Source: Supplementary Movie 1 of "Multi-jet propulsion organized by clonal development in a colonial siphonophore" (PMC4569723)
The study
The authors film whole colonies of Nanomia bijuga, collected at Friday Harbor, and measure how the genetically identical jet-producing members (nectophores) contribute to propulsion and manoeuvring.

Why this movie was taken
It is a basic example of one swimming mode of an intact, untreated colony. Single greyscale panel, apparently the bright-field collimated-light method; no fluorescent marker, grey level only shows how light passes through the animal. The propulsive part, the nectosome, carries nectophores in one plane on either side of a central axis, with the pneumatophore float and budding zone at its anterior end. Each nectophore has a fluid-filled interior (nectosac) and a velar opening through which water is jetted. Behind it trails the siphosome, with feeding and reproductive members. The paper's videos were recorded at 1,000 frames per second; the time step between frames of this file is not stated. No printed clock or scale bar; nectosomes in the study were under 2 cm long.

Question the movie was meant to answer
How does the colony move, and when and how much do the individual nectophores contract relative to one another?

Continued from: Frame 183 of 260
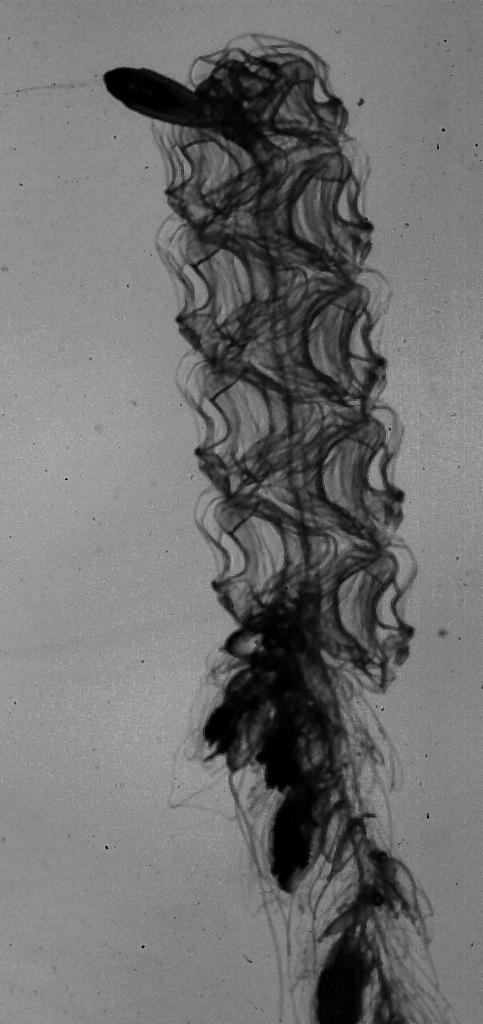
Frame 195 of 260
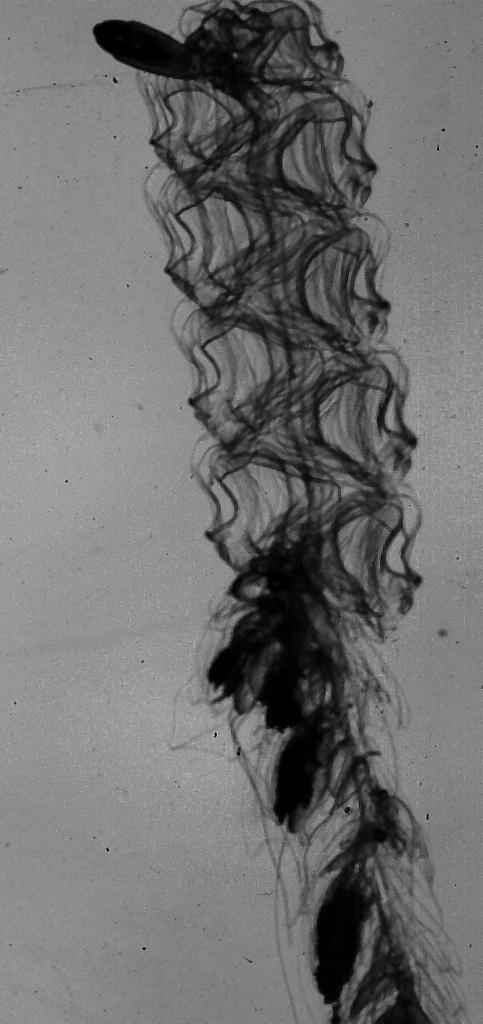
The colony is now clearly refilling. In both rows the nectosacs broaden together, so the nectosome widens noticeably, with each row's outer margin moving away from the stem. The gain is easiest to see in the bud-side sacs, whose curved inner walls and openings move apart as the streaked lining spreads. Relaxation has therefore spread through all the large nectophores, with no obvious lag from front to rear. Stored strain in the mesoglea is probably pulling the walls outward and drawing water past the folded vela, now small and crumpled. The streaks persist, so the sacs are only partly refilled.

Forward movement continues but slows slightly. With the jets apparently off, momentum probably carries the colony against drag, and water intake may add a little resistance. The siphosome closes up a little on the nectosome, strengthening the idea that its inertia is carrying it into a slowing front. The turn toward the float side has nearly faded, adding about a degree at most, and the float keeps its tilt.

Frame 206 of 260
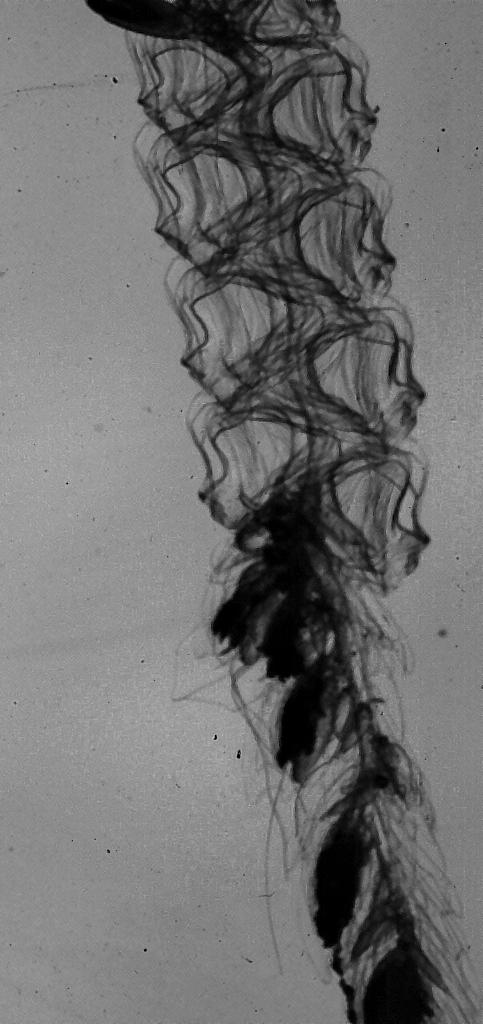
The colony is still refilling while it glides. The large nectosacs in both rows keep broadening together, carrying the opposing rows' outer margins several percent further apart. Front and rear sacs gain similar width, so recoil of the mesoglea is probably proceeding in parallel. Expansion is gradual, with no sudden re-inflation, as expected if water drawn in past the small, folded vela limits the rate. Lengthwise streaks remain in the lining, so refilling is incomplete, and no nectophore has begun a second contraction.

Forward motion keeps easing throughout, by a little under a tenth, so drag is steadily consuming the momentum left by the jets. The turn has almost stopped, as the rows widen with little further rotation of the stem.

The siphosome again advances further than the rear nectophores, and its more posterior zooids gain most, so the stem is compressing along its length. Inertia against the slower nectosome could do this; elastic or muscular stem shortening could contribute. The float and budding zone are leaving view, so their state is becoming hard to judge.

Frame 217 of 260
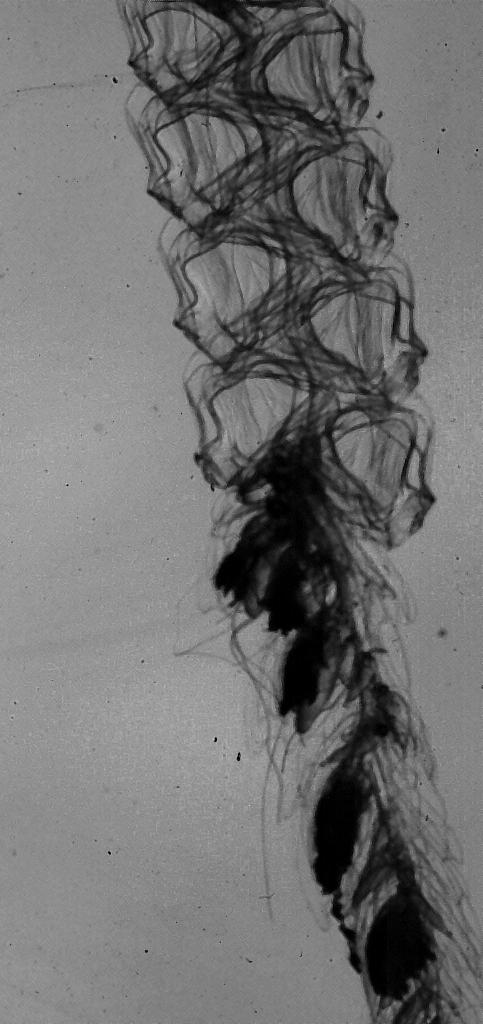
The nectophores are still refilling together as the colony glides, with no second contraction. Opposing outer margins move apart by about another 5% in both the middle and rear pairs. This steady, shared widening fits elastic recoil of the mesoglea in every unit at once, following the earlier shared contraction. The lining streaks are paler in places but persist, so the nectosacs are probably not yet full. The vela remain short and folded, with no everted nozzle to suggest outflow.

The nectosome slows only gently, by about 6%, with hardly any further rotation. Momentum therefore still carries it while refilling adds little obvious braking, and the turning imbalance has largely faded since the jets stopped.

The siphosome keeps closing up: its front zooids gain only slightly on the rear nectophores, but those farther back travel up to about a fifth farther. This graded compression continues the stem shortening already noted; inertia or active stem contraction could each produce it. The float has left view, so its recovery cannot be followed.

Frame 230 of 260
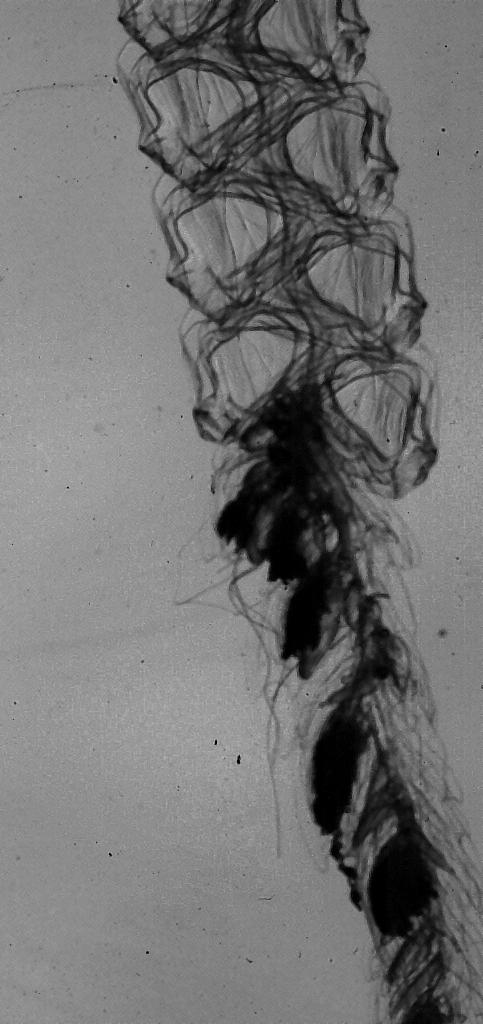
The nectophores are in the late, slower part of refilling. Outer margins of opposing sacs move only about 2–3% farther apart, less than before, and no sac starts a second contraction. Elastic recoil should weaken as stored strain in the mesoglea is spent, so this tapering fits passive refilling. The lining's streaks remain, most clearly in the rear nectosac opposite the float-side row, so it is probably not fully re-expanded.

The velum of the rearmost float-side nectophore gradually loosens from a dark, crumpled fold into a broader, paler flap without forming a nozzle. Probably the inward suction there is easing.

The colony still glides in nearly even steps with almost no further turning, so momentum outlasts the jets well into refilling. The siphosome keeps compressing: its front zooids barely gain on the nectosome, while those farther back again travel about a third farther. The gap thus closes along the stem's length rather than at one joint; inertia and active or elastic stem shortening remain possible.

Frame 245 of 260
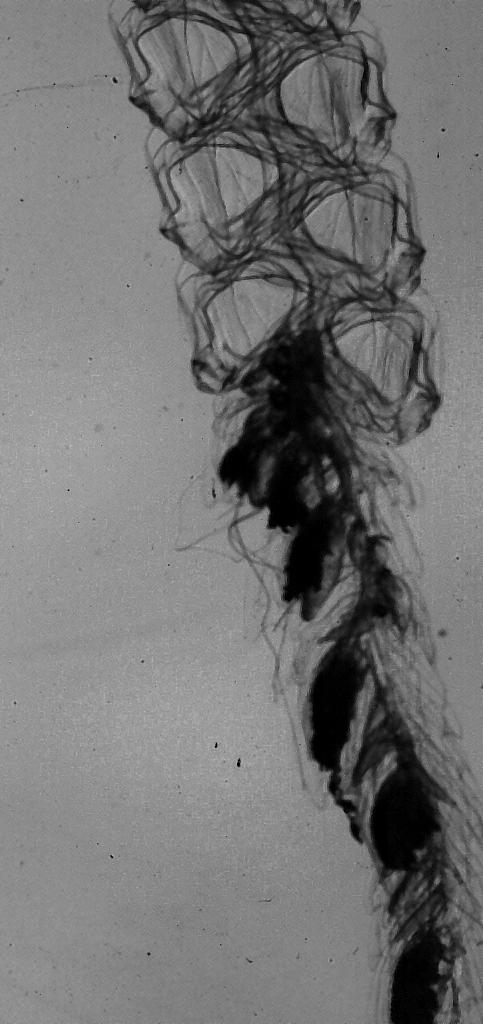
The nectophores are still in the slow tail of refilling, and the colony glides on without a second stroke. Opposing outer margins separate by only about 2–3% in the middle and rear pairs alike, no faster than before, so all units still seem to recoil together on the last of their stored mesogleal strain. Streaks in the lining persist, most clearly in the rear nectosac opposite the float-side row, so this sac is probably not yet full. The vela stay short and loosely folded, with no everted nozzle.

The nectosome advances in nearly even steps, turning at most another degree toward the float side. The siphosome keeps closing up: its front zooids barely gain on the rear nectophores, while those farther back again travel about 30% farther. Shortening thus continues well after jetting stopped; inertia and active or elastic shortening still both fit. A fine trailing thread, probably a tentacle, swings in toward the stem as the tow continues.

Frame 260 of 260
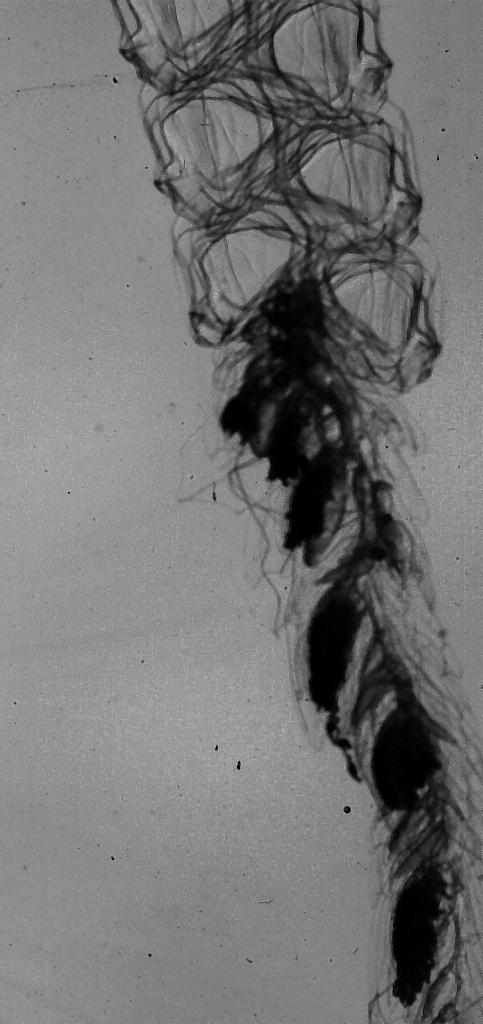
The colony ends the movie still gliding on its single stroke, with refilling slowed to a creep. The sacs widen by only about 2% over the interval, mostly toward the front, at roughly a quarter of the fastest refill rate, so mesogleal recoil is probably nearly spent. Streaks remain in the rear bud-side nectosac, which may mean incomplete filling or lining that has not smoothed out. The vela stay folded without nozzles, and no nectophore contracts again.

The nectosome slows only slightly and turns little. The siphosome's zooids farther back still travel about a quarter farther than the rear nectophores, so its stem keeps shortening; inertia and active or elastic shortening remain unresolved.

Overall, this is near-synchronous swimming: both rows showed one shared contraction, somewhat stronger in the row beside the bud, then brief staggering at its end and parallel refilling. Onset was visible only in the front nectophores, where the larger second pair led the youngest by two or three frames. From other work, *Nanomia* uses synchronous pulses for escape and asynchronous firing for steady swimming [PMC6784285], and a fast forward swim follows a stimulus to the siphosome [PMC13327542]; whether a stimulus triggered this stroke is not shown.

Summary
A *Nanomia* colony drives itself with one shared jet stroke, which its elastic nectophores then reset. The nectophores begin filled and relaxed (frame 1). The float draws toward the budding zone from about frame 18, before the colony moves. The vela start to evert at about frames 26–31, and the nectosome accelerates from about frame 36.

The nectosacs then narrow at a nearly steady rate until about frame 145, so the power stroke fills this whole period. Speed climbs to a peak near frame 132, where drag has caught up with thrust, then falls slowly although contraction continues. The vela collapse between about frames 166 and 180, front nectophores first, probably as pressure reverses. The nectosacs widen together, fastest near frame 190 and only creeping by 260, as expected from mesogleal recoil.

After the jets stop the colony glides and its siphosome closes up. Speed at the end is about half the peak. The heading turns roughly 15 degrees toward the float side, mostly between frames 100 and 195. Real time is unknown.

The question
The colony swims forward, float first, by near-synchronous jetting; no nectophore contracts twice. The movie answers this clearly for mode and partly for timing and amount. In both rows the larger second nectophore everts two or three frames before the youngest, a small lead in a stroke of about 140 frames, and the rows keep step. All nine are contracted together (133–151), and refilling is shared (183–260). Rear onset occurred out of view, so the full conduction delay cannot be measured. In another synchronous sequence of the study, vela behind the front one also evert slightly earlier, which fits excitation arriving from the rear or older bells responding sooner.

Every functional nectophore narrows strongly, including the youngest. From frame 70 to the end of the stroke, the bud-side row narrows by about 40% and the row opposite by about a third. Greater thrust there would fit the turn, but viewing angle remains an alternative. Float drag is also possible, though in that other sequence the colony turned away from its tilted float. Jet volumes and thrust cannot be measured.

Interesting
First, the float retracts about ten frames before the vela evert. A stem contraction may precede or accompany the swim command; stem twitches are known to accompany nectosome contractions [PMC13327542]. I am confident of the order, not the cause. Recording stem axons and nectophore muscle during filming, with and without a stimulus, would test it.

Second, the youngest nectophores start slightly later yet, with the second bud-side one, stop first (about frames 166–168); the third of each row stops last (about 180). Small cavities may empty sooner, or their muscle may relax earlier. The order is clear, though seen in one stroke. Tracking nectosac volume and muscle potentials by age over many strokes would separate these.

Third, the siphosome keeps shortening after jetting stops, with zooids behind the front cluster travelling up to a third farther than the nectophores (frames 195–260). The nectosome also shortens, by about 5% during the stroke. Shortening could bundle the zooids and cut drag, or simply reflect inertia as the nectosome slows. I am confident of the shortening, unsure whether it is active. Comparing stem length and electrical activity in normal and muscle-relaxed colonies towed through the same speed profile would test this.

